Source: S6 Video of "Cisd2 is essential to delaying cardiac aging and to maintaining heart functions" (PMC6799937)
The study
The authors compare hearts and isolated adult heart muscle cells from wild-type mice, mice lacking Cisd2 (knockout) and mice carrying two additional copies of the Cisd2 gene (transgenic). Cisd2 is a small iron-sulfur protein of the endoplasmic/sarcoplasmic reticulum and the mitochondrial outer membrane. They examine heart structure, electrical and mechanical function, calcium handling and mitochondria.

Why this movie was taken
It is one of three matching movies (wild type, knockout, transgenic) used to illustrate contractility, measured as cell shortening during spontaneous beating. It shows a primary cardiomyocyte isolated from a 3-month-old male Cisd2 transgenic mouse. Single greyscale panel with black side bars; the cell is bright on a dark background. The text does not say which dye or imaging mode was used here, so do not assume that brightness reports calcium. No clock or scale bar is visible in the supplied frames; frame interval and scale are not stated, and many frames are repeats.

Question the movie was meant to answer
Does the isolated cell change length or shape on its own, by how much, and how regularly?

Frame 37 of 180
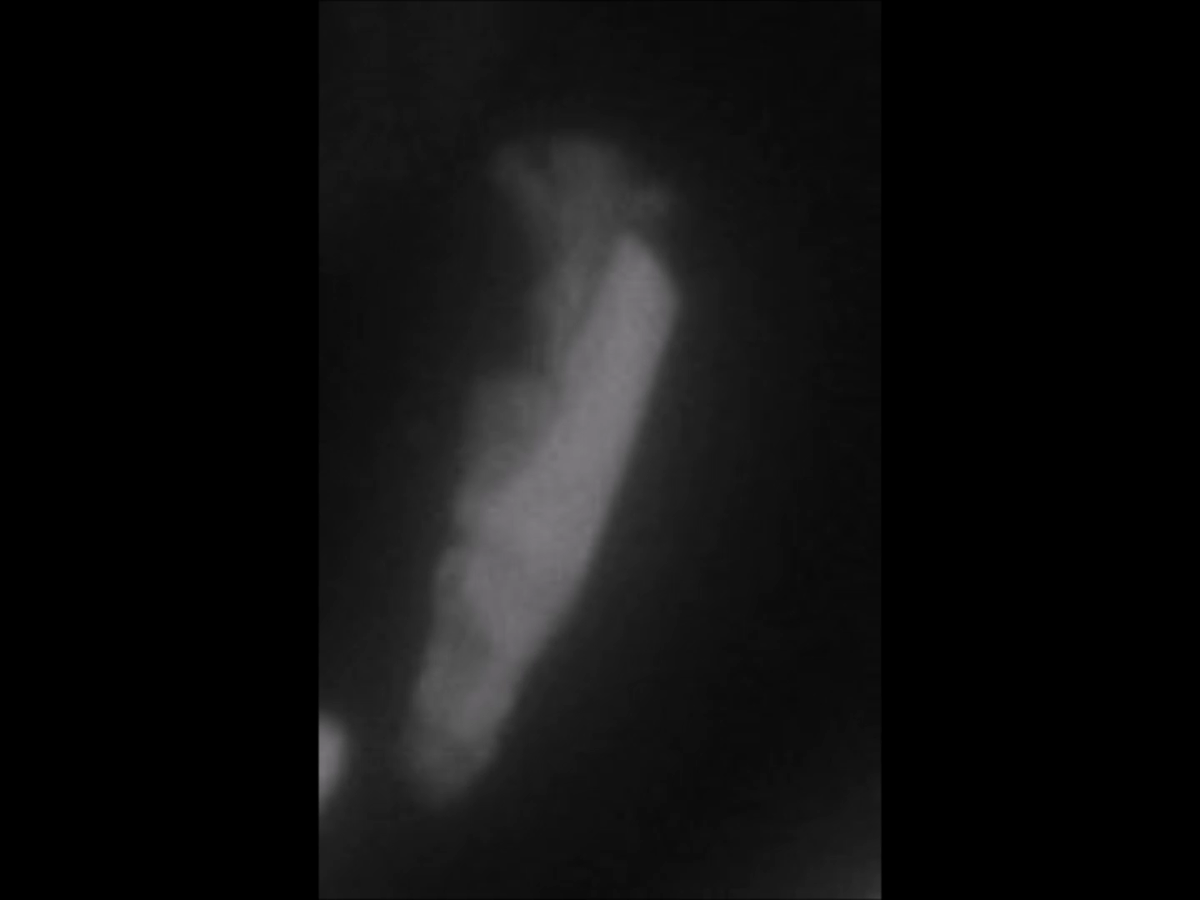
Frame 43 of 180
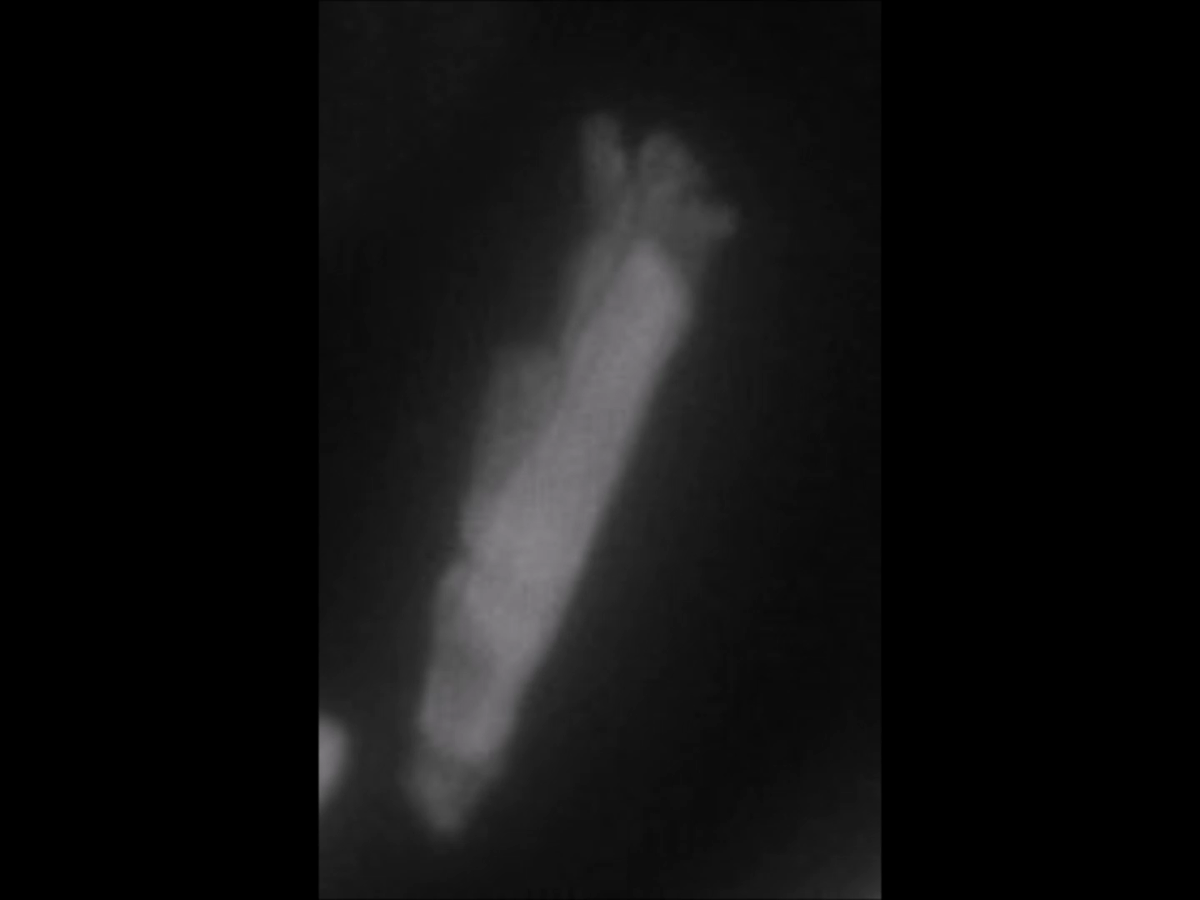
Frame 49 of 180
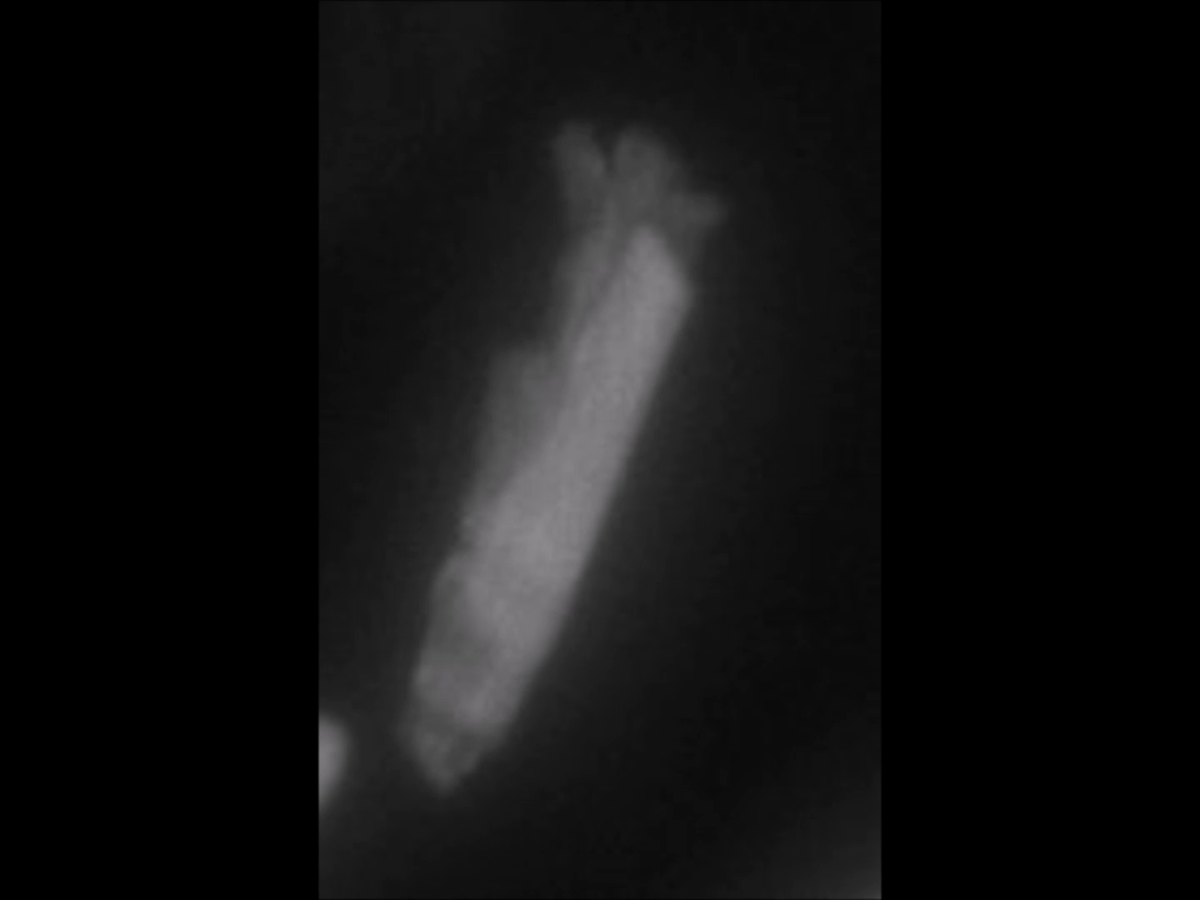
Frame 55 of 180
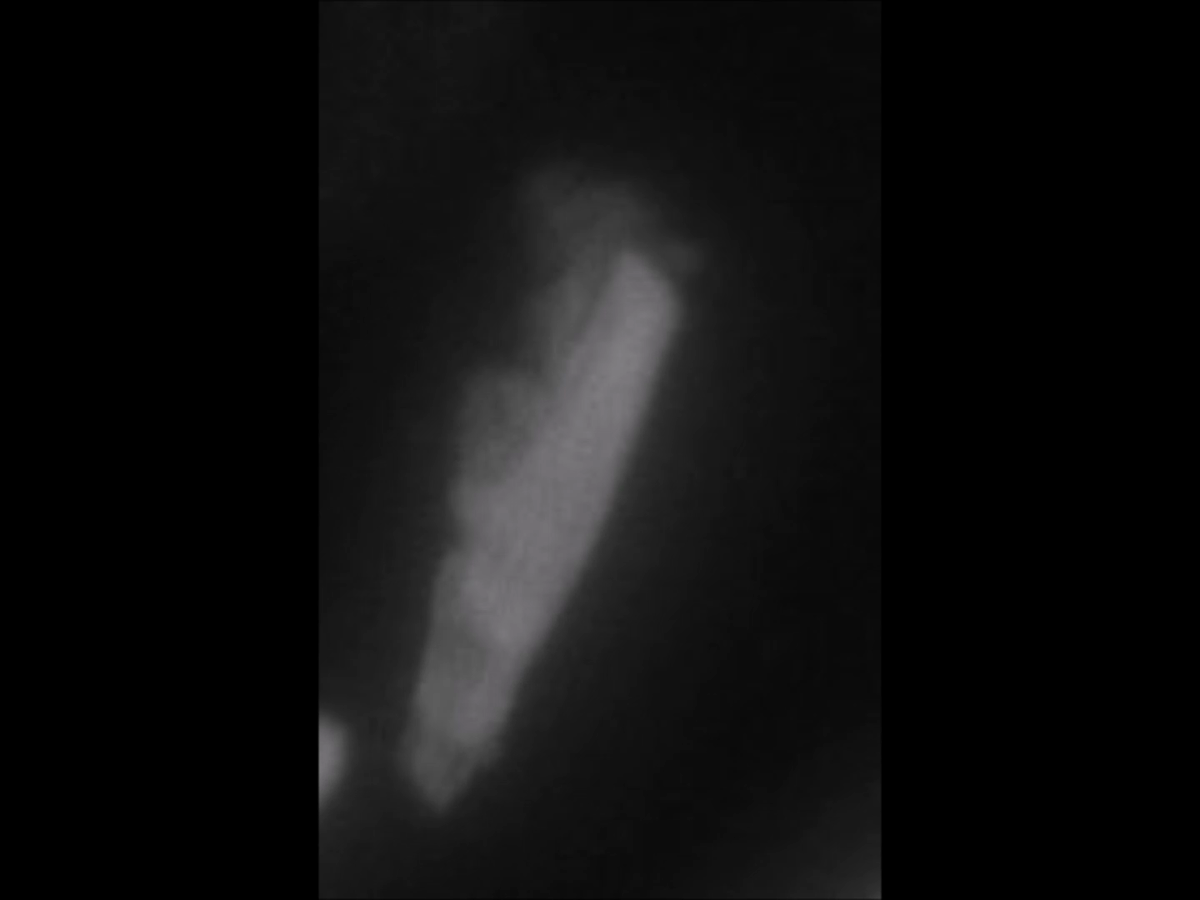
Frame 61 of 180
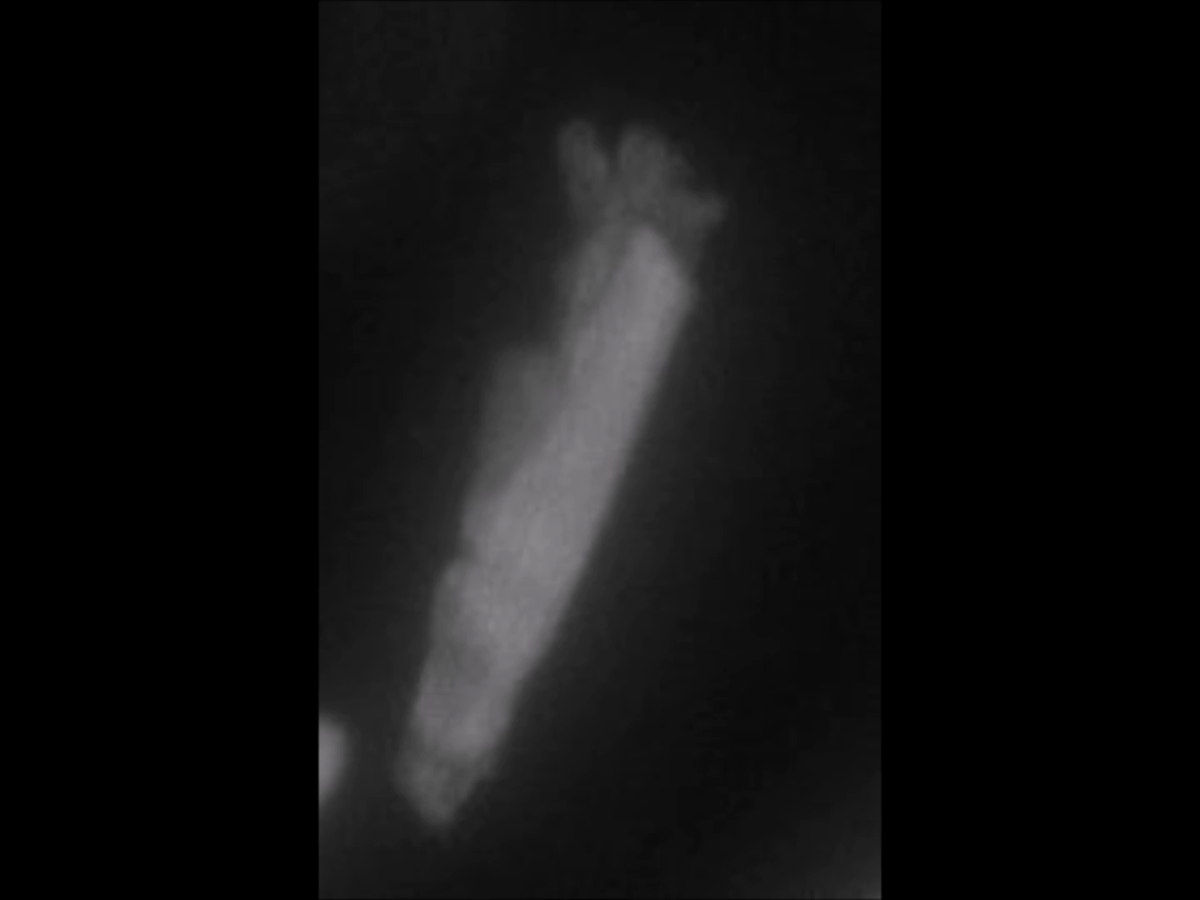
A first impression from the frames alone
The lobes keep their own sequence of retractions, including while the rod pauses. The lobes retract, swing and blur at frames 37, 55, 67, 79, 97 and 115, spaced two or three distinct images apart. The lobe-side half of the rod is short at 25, 37, 55, 67, 85 and 109. The two sets coincide in the middle of the movie and separate later. At 97 the lobes retract while the rod barely shortens, at 109 the rod is short with the lobes extended, and at 115 the reverse. This is what two weakly coupled oscillators slipping in phase would do, within one branched cell or between two attached cells. Aliasing or bending could imitate it.

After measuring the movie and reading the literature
Parts of a beating heart cell contract separately
In one slowly sampled movie, different stretches of an isolated mouse heart cell (or attached cells) shorten in different images, and the forked end and the rod are sometimes out of step, but 16 images cannot show whether the forked end runs on its own clock.

The deciding test cannot be run: fast imaging of length and calcium in both parts, with a membrane stain to count cells. What follows concerns one cell, 16 distinct images.

The separation is real but smaller than described. The movie has 30 distinct images, each held six frames. Tracking against rest, with noise below 1%, confirms all six lobe retractions and all six rod shortenings. The rod shortens without the lobes in 3 of 8 rod events (frames 25, 85, 109). The lobes shorten without the rod in 1 of 6 lobe events (115), and this falls to none or rises to two with the cut-off. At 97 the rod does not pause. The lobes blur or swing in 4 of 6 events, so tilt contributes.

The lobes are not the only separate part. Of 16 images, 11 show some zone short by more than 5%, and in none are all five zones short. At 49 only the lower rod and tail contract. In 4 of 11 the short zones are not adjacent.

I first read this as one contraction wave caught at different moments, because a bright zone crosses the cell in the transgenic calcium movie S3. A like-for-like check went against that. In S3 the end never lights up without its neighbour, and active zones are adjacent in every image. S3 is another cell and measures calcium, so this weakens the single-wave reading without excluding it.

Two separate clocks fit slightly better than one shared clock (1-2 against 3-4 misfits in 32 states, at five cut-offs), while in S3 the two fit equally. An extra free frequency and 16 undersampled points make this weak. Coincidences are at chance (P = 0.45) and shuffled trains fit a shared clock as well 39% of the time, so neither coupling nor slipping is shown. The common stop at 121 is a single event.

I therefore favour local contractions from more than one start site, in one cell or attached cells (about 50%), over a persistent lobe rhythm (20%), one wave train (15%) or tilt alone (15%). Calcium waves as the cause are untested here. Waves that start at random along a myocyte are known (PMC5852542); what is left as new is the lobe-rod timing in this one cell. The other beating movies add little: one end-only image of 30 in the knockout, and a folded cap in the wild type.

The paper outlines lobes and rod as one cell with a single 17% shortening and, in the passages found, says nothing of regional timing.

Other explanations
Two persistent rhythms, lobes and rod, coupled or not (first reader): about 20%. For: two clocks fit slightly better than one here (1-2 against 3-4 misfits), while in S3 the two fits are equal in 5 of 5 windows; lobe events are 2-3 images apart (P = 0.008, chosen after looking). Against: 16 samples, free frequencies; the tail also has its own sequence; both stop together (one event). Coupling itself is not shown: coincidences are at chance (3 of 6, P = 0.45) and a shared clock fits shuffled rod trains as well in 39% of draws. That result is compatible with independence; it does not argue against it.

One travelling wave train, undersampled: about 15%. I favoured this at first; the like-for-like check went against it. For: in S3 upper-end activity is followed by lower-end activity in the next image in 7 of 12 cases, the reverse in 2 of 13. Against: S3 shows 0 end-only events and 0 non-adjacent images; this movie has lobe-only shortening at 115 and 4 of 11 non-adjacent images. S3 is another cell and measures calcium, not length.

Tilt, bending or defocus as the whole cause of the lobe signal: about 15%. For: blur or swing in 4 of 6 lobe events. Against: at 115 the right lobe is still outlined while lobes shorten 31%; the tail-only event at 49 needs no tilt of lobes.

One cell or two is a separate question, unresolved. The dim layer carries lobes and left shoulder, which retract together at 37, 55 and 67, but at 109 the shoulder moves (-19 px) with lobes not retracted.

File artefact: under 3%; the ten resting images are stable.

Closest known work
PMC5852542 (opened by keyword), nearest: calcium waves in isolated rat ventricular myocytes start at random along the cell; local conditions change which region starts them. Same: several start sites in one myocyte. Differs: rat, calcium line scans, no branched end, no length by region. Left as new: only the lobe-against-rod timing in one forked mouse cell.

PMC9842683 (opened by keyword): calcium waves with oscillatory contractions, about 118 um/s, asynchronous between myocytes in saponin-treated rat heart; cites earlier work on wave collision in rat myocytes. Differs: injured cells, whole heart.

PMC6062622 (opened by keyword): spontaneous calcium release in neighbouring rat myocytes is asynchronous, then synchronous. Nearest to the attached-cell version. Differs: trabeculae, drugs.

PMC7758443 (opened by keyword): model of coupled myocytes; no matching experiment in passages read.

PMC517946 (abstract opening only): two independently beating cultured rat myocytes make contact. Differs: culture, two known cells.

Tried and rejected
Lobe-rod cross-correlation: 0.56 at lag 0, 0.61 at +2 images; no clear lead or drift. Brightness as calcium: the field, background included, dims by about 15-20% in frames 7-115 and recovers at 121, so it is not a local signal. S3 opposite-end comparison: ends active together in 1 of 48 images with 1-3 clock misfits, which seemed to match S6, but it compared opposite ends, not an end with its neighbour; the like-for-like version does not match, so I dropped the single-wave claim. First edge tracker failed on the rod corner at 43 and rod bottom at 49, 79 and 109; flow used instead.

